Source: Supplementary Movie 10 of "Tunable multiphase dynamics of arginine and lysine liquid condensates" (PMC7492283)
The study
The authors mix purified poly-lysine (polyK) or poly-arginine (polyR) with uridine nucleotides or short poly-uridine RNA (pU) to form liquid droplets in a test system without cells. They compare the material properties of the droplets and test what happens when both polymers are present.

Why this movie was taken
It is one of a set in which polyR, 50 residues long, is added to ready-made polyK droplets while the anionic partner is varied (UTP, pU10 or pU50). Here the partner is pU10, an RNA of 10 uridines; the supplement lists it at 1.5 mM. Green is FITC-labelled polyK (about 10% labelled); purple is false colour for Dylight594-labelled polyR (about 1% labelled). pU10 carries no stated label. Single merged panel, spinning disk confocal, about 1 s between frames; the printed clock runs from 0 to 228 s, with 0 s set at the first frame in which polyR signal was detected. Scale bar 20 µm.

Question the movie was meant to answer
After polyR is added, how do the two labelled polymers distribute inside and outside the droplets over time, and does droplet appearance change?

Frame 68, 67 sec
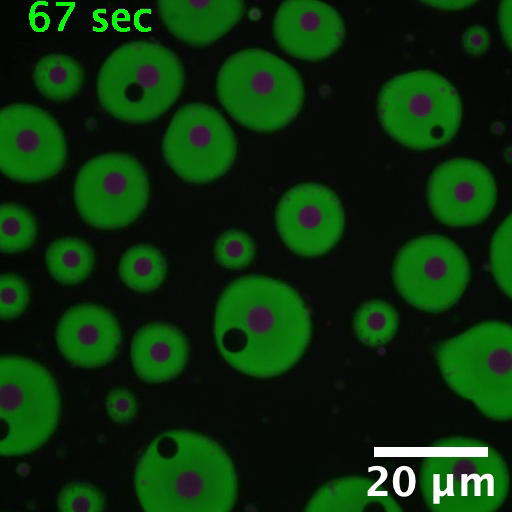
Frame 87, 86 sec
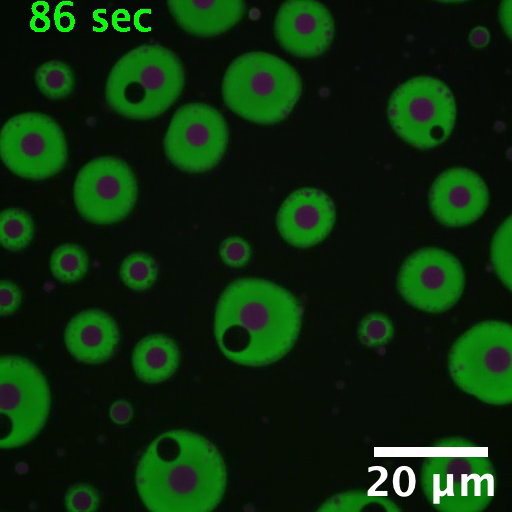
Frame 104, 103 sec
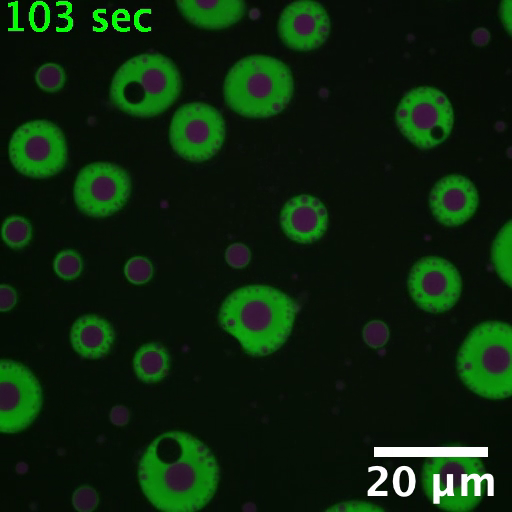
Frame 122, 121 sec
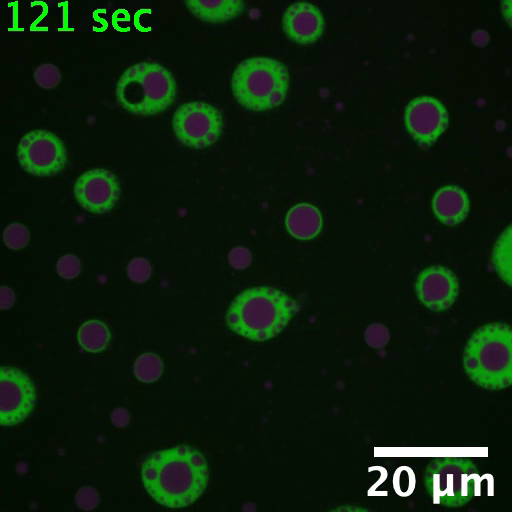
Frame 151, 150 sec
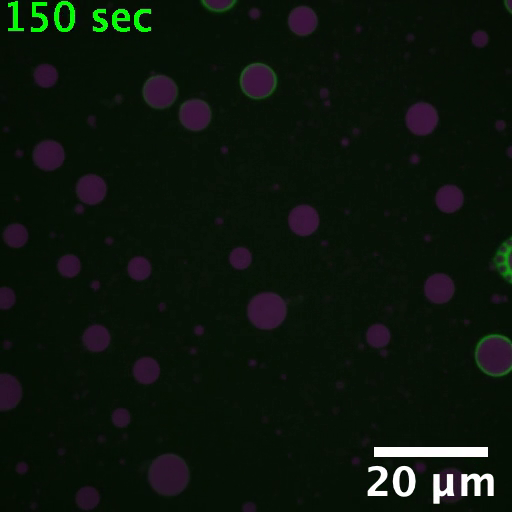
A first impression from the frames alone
A second, peripheral wave of polyR-rich droplets forms a near-regular ring in the polyK shell, separated from the core by a clear zone. Frames: the first polyR-rich phase appears near the droplet middle (about 15 to 38 s), not at the edge where polyR enters. Only from about 55 s, and later in bigger or more crowded droplets, do many small inclusions of similar size appear just inside the margin. The shell between ring and core stays free of inclusions for tens of seconds. By about 110 to 155 s the inclusions are nearly evenly spaced, and in the right-edge droplet they look packed like a foam. Inference: early polyR diffuses in and finds the central core, which drains its surroundings. Later influx, or local loss of pU10, exceeds what the core can drain, so the rim becomes supersaturated. This would be a reaction-diffusion, Liesegang-like pattern with a depletion zone set by diffusion length. An alternative is that excess cation at the rim first suppresses demixing there. The background describes no two-wave pattern.

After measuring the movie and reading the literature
Second wave of droplets forms under the rim
In one movie of poly-arginine invading poly-lysine/RNA droplets, all 11 droplets of 6 µm radius or more first gained an inner core and later many tiny inclusions in the shell, which in 9 of the 11 crowded towards the shrinking edge.

When poly-arginine is added to droplets of poly-lysine and a short RNA, it takes over the RNA and the lysine polymer leaves. The first reader saw two waves: a core near the middle, then a regular ring under the edge.

Two parts of that fail. The ring is no more evenly spaced than random placement with an exclusion distance, and it does not start later in larger droplets. 'Liesegang-like' is therefore unsupported.

The two waves are real in this movie. Cores appear by frame 32 in 16 of 16 droplets. In 11 of 11 droplets with radius 6 µm or more, inclusions accumulate in the outer shell from frames 52-92; in 0 of 5 smaller ones do they do so by the same rule. In 9 of 11 they crowd towards the rim more than artificial spots planted in the same droplet; two droplets do not. Late, larger inclusions contain poly-arginine (93% red-positive at frame 110), but per droplet the red test is clear in only 7 of 11, so small ones remain unclassified and some may be vacuoles.

A clue to the cause: with inclusions masked, red signal under the rim starts flat and climbs above mid-shell in 10 of 10 droplets by frame 72, while green is lower there. The rise precedes the ring in 9 of 11 droplets; in two the ring comes first. Inclusions stay near the same depth as the edge retreats, then fuse with the core. Outside particles are too few to be the source.

With UTP (three movies) speckles first form across the droplet section; with pU50 (one movie) they form at the rim without a core. Published viscosities rise in the same order. I infer transport-limited demixing under a receding edge, about 60% likely. This cause is untested: it would need labelled RNA, a dose series, z-stacks and a second pU10 movie. Red differences are 1-2 grey levels in compressed video, and equal core sharpness at all sizes means 'central' is safe only in the image plane.

The paper reports internal nucleation, slower inversion with longer RNA, and vacuoles. Fig. 6b prints this series but skips 90-150 s; Supplementary Fig. 5 shows satellites beside a core in premixed samples. The nearest opened work is successive internal phases in emulsion droplets (PMC8235090). What is left as new is the core-then-rim order: a modest new case of a known kind.

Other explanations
(a) Projection or glass-plane effect: open, 0.15-0.2. Core edges are equally sharp at all droplet sizes (16 droplets, rho -0.04, p 0.89), so cores may share one height near the glass and 'central' is safe only in xy; settling looks too slow at 0.5-5 Pa.s (inference). One plane only: untestable. (b) Uniform nucleation with inner spots swallowed by the core: 0.15 as main cause; rim red excess and coreless Movie 11 speak against it as sufficient. (c) Uptake of outside polyR droplets: 0.05; 1-4 red puncta lie within 15 px of any droplet at frames 60-100 while shell inclusions rise from 28 to 110. (d) Label-free vacuoles: rejected for the larger late inclusions, not for every small one; in 4 of 11 droplets the red test is even or negative, and true vacuoles coexist, as the paper says. (e) Liesegang banding: 0.05; one ring, no regular spacing. (f) Excess cation first suppressing demixing at the rim: untestable with unlabelled pU10.

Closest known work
Nearest opened: PMC8235090 (passages): polymer droplets losing one component to the bath form scattered particles, then cores and second and third layers in succession, slower in larger droplets. Same: mass transfer across the edge drives successive internal demixing. Different: nonbiological, far larger (280-580 µm), concentric layers, no competing polymer. PMC7492283 (source, opened): same system, internal nucleation; no rim wave described. PMC9828839 (opened, passages): fuelled coacervates, kinetic core/shell changes, vacuoles in dissolution; no rim ring. PMC10515642, PMC9824353, PMC7870978: abstracts only (evaporating-droplet surface demixing; periodic coacervate membranes; equilibrium multiphase). Left as new: the core-first, rim-later order in a pU10 droplet and the rim polyR excess around it.

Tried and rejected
A coarse detector found 12-41 spots per frame and no robust rim bias; the finer one, checked by overlay and injected spots (recovery 99% at frame 60, 67% at 98, 43% at 110, 23% at 122), did. Late counts are lower bounds; by frame 122 the test has no power (p 0.98). First red profile redone with inclusions masked and paired by droplet, then per droplet with a stricter mask. Not supported: regular spacing, later onset in larger droplets, external capture. Ring onset depends on the detection rule (frames 63-101 in a check). Droplets 13 and 25 pass the red threshold at or near the first frames tested, so their lead time is uncertain. Spot ranks in other movies use red and depth only: compare direction, not size. Seven literature searches, openly licensed papers only, found no description of this pattern.

